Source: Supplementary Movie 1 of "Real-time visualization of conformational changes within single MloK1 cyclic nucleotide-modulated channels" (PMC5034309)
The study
The authors use high-speed atomic force microscopy (HS-AFM) to image MloK1, a cyclic nucleotide-modulated ion channel from the bacterium Mesorhizobium loti, in lipid membranes in buffer at different concentrations of its ligand, cAMP. Each channel is a tetramer; each of its four subunits carries one cyclic nucleotide-binding domain (CNBD) that protrudes from the membrane.

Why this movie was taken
It is a high-resolution view of a very small area, meant to resolve single CNBDs within a tetramer. The sample is wild-type, unlabelled MloK1 in densely packed 2D crystals adsorbed on mica. The matching figure panel gives the buffer as 100 µM cAMP; the movie caption does not state it. Colour shows height only: dark is low, bright is high, full colour scale 2 nm. There is a single panel, 40 × 40 pixels, covering 30 × 30 nm. Frames are 540 ms apart; 43 frames, about 23 s if none were skipped. No clock or labels are known to be printed in the frames.

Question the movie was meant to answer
How does the surface height of individual CNBDs within a tetramer behave over time, and how do the subunits compare with one another?

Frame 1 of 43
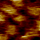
MloK1 is a bacterial potassium channel made of four subunits around a central pore, and each subunit carries a cAMP-binding domain (CNBD) that would lie in the cytoplasm in the cell. The CNBDs are exposed to the bath here, so an AFM tip can touch them directly. In other work on MloK1 2D crystals, the CNBDs occupy a range of heights. The compact position near the membrane is read as cAMP-bound and linked to an open channel, the extended one as cAMP-free, and occupancy seemed incomplete even in cAMP-saturated crystals (PMC6461647). If the buffer is 100 µM cAMP, as the figure panel says, most but perhaps not all sites should be occupied. The experiment therefore asks how steady each domain stays at constant ligand, and whether the four subunits stand equally high.

At the start, the packed channels present raised units roughly 6–10 nm across, most about 10–11 nm apart, separated by deep gaps. A single CNBD should be only about 3–4 nm wide, so each unit is probably a whole tetramer whose CNBDs are not yet resolved. Their tops already differ: the central channel is moderately high, while its upper-left neighbour carries taller crests. The narrow crests follow single scan lines, so they could be brief domain movements or tip noise. One frame cannot separate lasting differences from fluctuation.

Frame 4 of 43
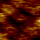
Several channels now stand lower while their neighbours stay raised, so the CNBD layer is not moving as one rigid sheet. Over about 1.6 s the central channel shrinks from a broad plateau to a single thin ridge, its mean height falling step by step from about 0.8 to 0.5 nm on the height scale. The channel below and to its left stays full for one more frame, then also flattens. The upper-left channel and the one at the left edge remain prominent, and raised units keep their places, so the lattice holds and the change is mainly in height.

If cAMP is at 100 µM, an emptied working site should refill within milliseconds. Sinking is also the direction that other work assigns to the cAMP-bound state (PMC6461647). The lowering is therefore more likely CNBDs tilting or settling toward the membrane than loss of cAMP. The topmost and upper-right channels also look lower in the latest frame, and contrast falls across the field, so a shift in tip force or contact probably contributes. Recovery in later frames would favour reversible fluctuation, but would not alone exclude the tip.

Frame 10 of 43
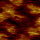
The channels' CNBD surfaces rise and fall separately and reversibly, as expected of flexible domains that never settle at one height. The central channel stays mostly low for about 2 s as ridges or small patches, broadening briefly at frame 7. At frame 9 it forms a compact, taller block with a raised rim around a slight dip, then collapses within one frame to a narrow arch reaching toward its upper-left neighbour. The lower-left channel recovers earlier, by frame 7, while the upper-right one is back at frame 5 and stays raised.

At frame 8 the left-edge channel is very tall while the centre, crossed by many of the same scan lines, shows only a small crest, so a general tip-height shift cannot explain the difference. Such a shift may explain part of frame 4's dimming, since the topmost and upper-right channels recovered together.

Reversible tilting of CNBDs remains the likelier cause, though the movie cannot show which sites hold cAMP. Each channel is scanned in roughly 0.1 s, so partial shapes like the arch could be domains moving mid-scan, though tip pushing could do the same.

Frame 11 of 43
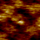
The central channel rises abruptly on one side: within one 0.54 s frame the thin arch gives way to a compact knob, the tallest point in the field at about 1.7 nm on the height scale, where the surface was low. The knob is roughly 5 by 3 nm, about the size of a single CNBD, and spans several scan lines, so it is not a one-line spike. A CNBD probably swung up from the membrane. Other work reads the extended position as cAMP-free (PMC6461647), and this study's companion movies describe unliganded CNBDs as 'blinking', so one subunit may lack cAMP even here. If so, the jumps would be restless motion of a subunit that stays empty, since a working site should refill within milliseconds. A mobile bound domain, or a tip tug, remains possible.

A second, lower patch stands about 5 nm away, probably another subunit of the same tetramer, though one CNBD caught mid-move is not excluded.

Meanwhile the lower-left channel flattens and the lower-right one loses its crest but stays broad, while the left-edge and upper-left ones remain tall. Opposite changes in one scan argue against a uniform tip shift. Whether the knob lasts will show if this is a stable upright state or a brief excursion.

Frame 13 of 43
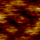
The tall central channel does not hold its raised state: it lasts through frame 12, is joined by a second peak, then drops by frame 13. The knob was therefore a brief excursion, lasting roughly 0.5–1.6 s if continuous. In frame 12 the new peak stands about 3–4 nm from the knob, near the earlier low patch, and nearly reaches the top of the height scale. These may be two adjacent CNBDs raised together, or parts of one domain shifting mid-scan. Their shared fall hints at coupling between subunits, but one episode cannot show it.

By frame 13 only a low band and a small patch remain there, while the left-edge channel is taller than in frame 12 and the lower-left and lower-right ones are more prominent. A uniform tip shift cannot produce those opposite changes. One or two CNBDs have probably moved between an extended and a lowered position, although height alone cannot show whether cAMP left or returned, and local tip pulling could have exaggerated the peak.

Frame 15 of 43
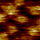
The channels return to a raised state after the central excursion, again without moving in step. The central channel rebuilds over about 1 s, first as a small patch at frame 14, then as a broad block about 7 by 5 nm at frame 15, well below its frame-12 peak. So it probably has an intermediate height as well as low and very tall ones, or the scan averages faster motion. Its two ridges lie only about 2 nm apart, too close to read confidently as separate subunits.

The upper-left channel becomes the tallest, gaining a sharp crest at its lower edge; at roughly 10 nm across it is probably a whole tetramer. The bottom-left channel is already tall at frame 14, while the left-edge one dips and then recovers. The right-edge one declines by frame 15.

Many channels stand taller at frame 15 while some gaps deepen, so gentler tip contact or a sharper tip could contribute. The opposing changes still favour flexible CNBDs moving separately in different channels. Nothing in the surface height reports whether cAMP binding changed.

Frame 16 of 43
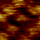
The central channel sinks from its intermediate height instead of settling there: within one frame its broad block becomes a lower patch with three faint lobes about 3–4 nm apart. The intermediate level is therefore not yet shown to be a stable state. The lobes are tempting to read as subunits, but they are shallow and only a few scan lines apart, so they could equally be parts of one or two mobile CNBDs caught mid-scan.

The upper-left and lower-right channels also lose their sharp crests, the upper-right one lowers and the lower-left one flattens slightly. So many channels dropping together, right after many looked taller at frame 15, suggests that tip contact contributed to both changes. It is probably not the whole cause: the left-edge channel stays tall and the topmost one rises slightly. The right-edge channel remains low, with only a small crest returning. CNBDs are probably still fluctuating beneath a shared change in tip contact, while the packing holds.

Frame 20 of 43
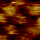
The right-edge channel rises in one step and then eases back. At frame 17 it is still low, with only small crests along its lower border. At frame 18 it becomes a tall mass several scan lines thick, then settles to moderate height at 19 and 20. A separate signal at the border with the lower-right channel comes close to the top of the height scale in frames 18 and 19. That signal is only one or two scan lines thick, so the tip probably tugged a loosely held domain there, but its recurrence from frame 17 suggests something mobile.

In frame 18 the upper-left, upper-right and lower-left channels fade while the right-edge one is tall. Softer or harder tip contact could explain the shared fading, but not the opposite rise.

The central channel stays low to intermediate, changing from an arch at frame 17 to a sharp oblique ridge at 19. By frame 20 the upper-left channel has recovered to a block about 10 by 7 nm with peaks 3–4 nm apart, and the central one shows ridges about 4 nm apart around a lower middle. That spacing suits CNBDs within one tetramer standing at unequal heights, though they cannot be assigned.

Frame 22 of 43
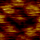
The central channel loses height unevenly over about 1 s, as expected if CNBDs in one tetramer can move separately. Its raised areas shrink at frame 21. By frame 22 a moderately high patch, about 5 by 2 nm, persists on its upper side, while the ridge that stood opposite, about 4 nm away, has sunk nearly to the level of the gaps. This patch could be one CNBD or two unresolved neighbours. The missing side may be domains tilted down, as expected with cAMP bound, or a mobile one moving too fast for the scan; height alone does not tell which sites are occupied.

The upper-right channel instead gathers into a tall compact plateau at frame 21, then spreads into lower peaks roughly 3–6 nm apart around a shallow dip. That ring-like outline strengthens the whole-tetramer reading, though the peaks cannot be assigned confidently. The lower-right channel gains ridges as the centre falls, which argues against uniform tip shift. The lower-left spike at frame 21 is one scan line thick and gone next frame, so tip noise could explain it.

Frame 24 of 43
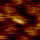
The side of the central channel that had sunk by frame 22 is now its tallest part, so its lowering was reversible and the subunits do not keep a fixed height ranking. At frame 23 the channel recovers only a low, uneven surface; by frame 24 an oblique crest about 8 by 3 nm stands there, while the opposite side stays lower. Its two peaks, about 3 nm apart, recall the paired rise of frame 12, and they stand on the same side of the channel. They may be adjacent CNBDs rising together, or one domain shifting during the scan. The crest spans about five scan lines, so it is not a one-line spike, though tip dragging could contribute.

The upper-left and left-edge channels are tall at frame 23, then fall as the centre rises; the upper-right one declines through both frames. A shared change in tip contact may explain much of that fading, but not the central rise. The repeat at one place fits a subunit that blinks because it lacks cAMP, as the study's model proposes, but an unusually mobile bound domain would look the same.

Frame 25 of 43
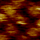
The central channel keeps its newly raised side up for a second frame while losing part of its height, so this excursion decays more gradually than the sharp drop at frame 13. The crest thins to about 8 by 2.5 nm, with peaks about 2.5 nm apart, and lies roughly 2–3 nm from its frame-24 position. Neighbours shift unequally, so the displacement could be a CNBD leaning outward, a different subunit becoming the tallest, or local scan distortion. A lower patch persists about 4 nm away, so the two sides remain unequal.

The upper-left protein swells into a broad raised mass and the left-edge one becomes tall again. Their joint rise could partly reflect gentler tip contact, but not the central decline.

The lower-right protein now shows a rim roughly 7 nm across around a slightly lower middle. That supports the whole-tetramer reading, with CNBDs probably ringing the channel axis, though four separate domains are not resolved.

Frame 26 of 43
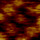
The central channel's raised side drops within one 0.54 s frame, leaving only a low patch about 3–4 nm across and a fainter one about 3 nm away. Where the crest stood, the surface is low again, falling to gap level along its outer edge. The decay had begun gradually at frame 25, but the excursion ended abruptly, much like the one at frame 13, and lasted a similar time, roughly 0.5–1.6 s if continuous. The opposite side sinks too, a second shared fall that again hints at coupling between subunits, though two episodes cannot establish it.

The upper-left and left-edge channels also lose their highest points, so firmer tip contact may contribute. It cannot explain why the topmost channel broadens and one at the bottom edge gains a tall peak. The lower-right channel keeps its upper rim but loses the opposite one, probably because its CNBDs settle unequally. The tall state again looks short-lived. Its end fits a CNBD tilting back toward the membrane, but nothing here reports whether cAMP bound at that moment.

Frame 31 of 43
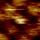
The central channel reaches a tall state again after about 2.7 s mostly at low to intermediate height. It shows an arch at frame 27, a small patch at 28, an oblique ridge at 29 and a lower patch at 30, then jumps within one frame to a mass about 6 by 4 nm near the top of the height scale. This repeats the excursions of frames 11–12 and 24–25 on the same side of the channel, so the tall state is rare but recurrent. A lower shoulder lies about 4 nm away, perhaps a second CNBD. The tall mass ends abruptly along a scan line, so a domain may have dropped mid-scan, or the tip may have dragged it.

The lower-right and right-edge channels fall as the centre rises, against a uniform tip shift. The upper-right channel keeps one outer side tallest through frames 27–30, so height differences within a channel can persist for over a second. Recurrence at one site, while neighbours stay near their usual height, fits one or two subunits that blink without bound cAMP; a loose bound domain remains possible. The upper-left spike is one scan line thick and is probably tip noise.

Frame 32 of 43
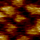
The central channel drops out of its tall state within one 0.54 s frame, but this time it settles to an intermediate height instead of falling as low as in frames 13 and 26. It keeps a block about 8 by 5 nm with two ridges 2–3 nm apart, while the lower border of the tall mass has sunk close to gap level. The excursion was seen in a single frame, so it lasted under about 1.1 s if continuous. The ridges are too close to assign to separate CNBDs, but the end of a tall state evidently need not flatten the whole channel.

Several surrounding channels stand taller as the centre falls: the right-edge one regains a high crest, and the left-edge, lower-left and lower-right ones rise slightly. The upper-left and topmost ones hardly change in mean height, although the upper-left one again shows a block about 10 by 7 nm with peaks 4 nm apart. Gentler tip contact could explain part of the rise, but not the central drop, which fits an extended CNBD tilting back toward the membrane. The upper-left spike is gone, which fits tip noise.

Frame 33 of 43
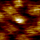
The central channel springs back to its tall state one frame after leaving it, rising within 0.54 s from an intermediate block to a mass about 6 by 4 nm that comes within about 0.05 nm of the top of the 2 nm scale. The side that had sunk by frame 32 is again among the highest parts, with two merged peaks about 2 nm apart and a lower shoulder opposite. One or two CNBDs are probably flipping between a lowered and an extended position. Frames 31 and 33 may therefore be one burst with a brief dip, which would make the excursions clustered rather than simply rare. Such clustering would suit a subunit that flickers while it lacks cAMP, though the abrupt lower border again leaves room for tip dragging.

The left-edge, right-edge and bottom-left channels fall as the centre rises, reversing frame 32. Levelling each image around a very tall feature could produce some such opposite changes, so they are weak evidence of independence. However, the open gap on the same scan lines is not pushed down here, and the topmost channel gains crests, so levelling does not account for everything.

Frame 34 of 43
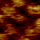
The central channel leaves its tall state again within one 0.54 s frame, and the side that rose in frame 33 sinks close to gap level. A mobile CNBD probably tilted back toward the membrane, or escaped tip dragging. What remains is a low, broken rim about 7 by 4 nm around a shallow dip. The tall mass had stood on the lower side of this rim, as had the knob of frame 11, the crest of frame 24 and much of the height in frame 31. One or two subunits may therefore make most of the tall excursions, so the tetramer need not fluctuate evenly. That is what one would expect if only some subunits lack cAMP, but a loose or damaged subunit would behave alike.

The upper-right channel now forms a clearer rim, about 8 by 6 nm, with two high points 4 nm apart, which strengthens the whole-tetramer reading without resolving four CNBDs. It and the right-edge channel rise as the centre falls, which image levelling could partly produce. The lower-right channel loses its ridges but keeps a compact peak, and the lower-left one stays low, so levelling cannot explain everything.

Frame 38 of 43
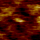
The central channel sinks step by step over about 1.6 s, then jumps to its tall state within one 0.54 s frame. Its rim breaks up at frame 35, leaves small patches at 36 and one faint ridge at 37. At frame 38 an oblique crest about 8 by 3 nm rises on the lower side, with two peaks roughly 3 nm apart, while the opposite side stays low. This resembles frame 24, and strengthens the idea that one or two adjacent CNBDs make most excursions, probably by swinging out from the membrane, the direction read elsewhere as cAMP-free (PMC6461647). The abrupt lower border recurs too, so the tip could be repeatedly pulling the same loose domain.

The lower-right channel forms a broad block at frame 36 but largely flattens at 37, before the centre rises, so levelling around the central peak cannot explain that loss. Nearly every other channel also fades at 37, the right-edge one excepted, and most stay low at 38. Firmer tip contact probably contributes, so the central jump occurs against a generally lowered field. The upper-left channel stays broad, and the right-edge one keeps two peaks about 3 nm apart, so heights remain unequal.

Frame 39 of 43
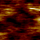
The central channel's raised side drops within one 0.54 s frame, leaving the whole channel barely above the gaps. Part of the crest's former place is now at gap level, and only a faint low surface persists beside it. This excursion appeared in a single frame, so it lasted under about 1.1 s if continuous. The opposite side was already low at frame 38, so this collapse adds little evidence for coupling between subunits. One or two mobile CNBDs probably tilted back toward the membrane, or slipped free of the tip; whether cAMP bound or left is not visible.

The upper-right channel gains a crest about 8 nm long that comes close to the top of the height scale. It is only about two scan lines thick, so tip dragging of a loose domain is likely. The right-edge channel's two peaks become one between them, perhaps from motion during the scan. The lower-right channel regains a ridge, while the lower-left one stays low, so recovery remains uneven.

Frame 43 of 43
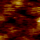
The right-edge channel stays tall from frame 39 to the end, about 2.2 s, while the central channel remains low, showing only faint ridges and small patches that strengthen briefly at frame 42. The short-lived tall state therefore describes the central channel, not every channel. The right-edge height spans several scan lines and resolves into two peaks 2–4 nm apart in frames 41 and 42, so it may be two raised CNBDs of a channel cut off by the image border. Tip tugging alone explains this less well than the thin upper-right crest, which vanishes at frame 40, returns at 41 and is gone again by 42.

Most other channels also stand about 0.1 nm lower than before frame 37, so tip contact has probably firmed, but the centre falls further than they do. At frame 43 the topmost channel gains a knob about 3 nm across as the upper-left and upper-right ones subside. Over the movie, the packing holds while heights change unequally between and probably within channels. A few CNBDs, perhaps those lacking cAMP, probably swing up for different lengths of time; independence between subunits and freedom from tip influence remain unproven.

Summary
Each MloK1 channel carries four cAMP-binding domains (CNBDs) on flexible attachments to the membrane-embedded pore. In other work, cAMP binding draws them toward the membrane and is linked to an open channel, while the extended position is read as cAMP-free (PMC6461647). The raised units here, most about 10–11 nm apart, are probably whole tetramers. Their packing holds for 23 s while their surface heights keep changing.

The central channel varies most. It starts at moderate height and falls low by 1.6 s. It forms intermediate blocks at about 4.3 and 7.6 s, and rises tall at 5.4–5.9, 12.4–13.0, 16.2, 17.3 and 20.0 s, each time dropping within one or two frames. From 20.5 s to the end it stays low. Most neighbours change less, although the right-edge channel rises at about 9.2 s and stays tall from 20.5 s. From about 19.4 s most other channels stand roughly 0.1 nm lower, probably through firmer tip contact.

The tall excursions resemble the 'blinking' in the study's companion movies, where by a simple height threshold 4–11% of channels become very tall at least once in 100 µM cAMP. In 10 nM the share grows from 7% to 36% over 90 minutes. The study's model assigns blinking to unliganded CNBDs, so the central channel may have one or two empty subunits. This movie does not report ligand, and a loose bound domain or tip dragging remains possible.

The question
The movie answers this partly. Surface height within a channel is neither constant nor uniform, and the changes are reversible. In the central channel one side sinks by frame 22, becomes the tallest by 24, and is low again by 26. It is tall at 33 and 38, and low at 34 and 39. Peaks 2–4 nm apart could be neighbouring subunits, and the rims in frames 25 and 34 suggest CNBDs around an axis. Four separate domains are never securely resolved, however, so subunits cannot be tracked or called independent. Scan-line streaks, possible image levelling and a height scale that cuts off the deepest gaps also limit height comparisons.

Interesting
First, every tall state of the central channel stands on the same side (frames 11–12, 24–25, 31, 33, 38), while the opposite side, about 3 nm away, peaks only at intermediate height (frames 9, 15). One or two subunits may be unusually mobile, most simply through lost cAMP, but also damage or strained packing. A working site should refill within milliseconds at 100 µM, so bursts spread over 15 s would need a subunit that stays empty or cannot bind. I am fairly sure of the pattern, but not of its cause. Varying tip force, rotating the scan direction and titrating cAMP would separate these.

Second, the tall patch often has two peaks 2–4 nm apart that appear together (frames 12, 24, 38). Adjacent CNBDs may move cooperatively, or one domain may shift mid-scan. Confidence is low. Faster line scanning across both peaks, or concatenated tetramers with one binding-deficient subunit, could test this.

Third, tall states last very differently: about a second or less at a time in the central channel, but over 2 s in the right-edge channel, which stays tall while the centre remains low (frames 39–43). Over the whole movie these two tend to move oppositely. They share scan lines, so image levelling could contribute, or channels may have slow modes or influence neighbours through the lattice. Confidence is low, from few events and one channel cut off by the border. Longer, wider movies of dense and sparse channels would give dwell times and correlations.

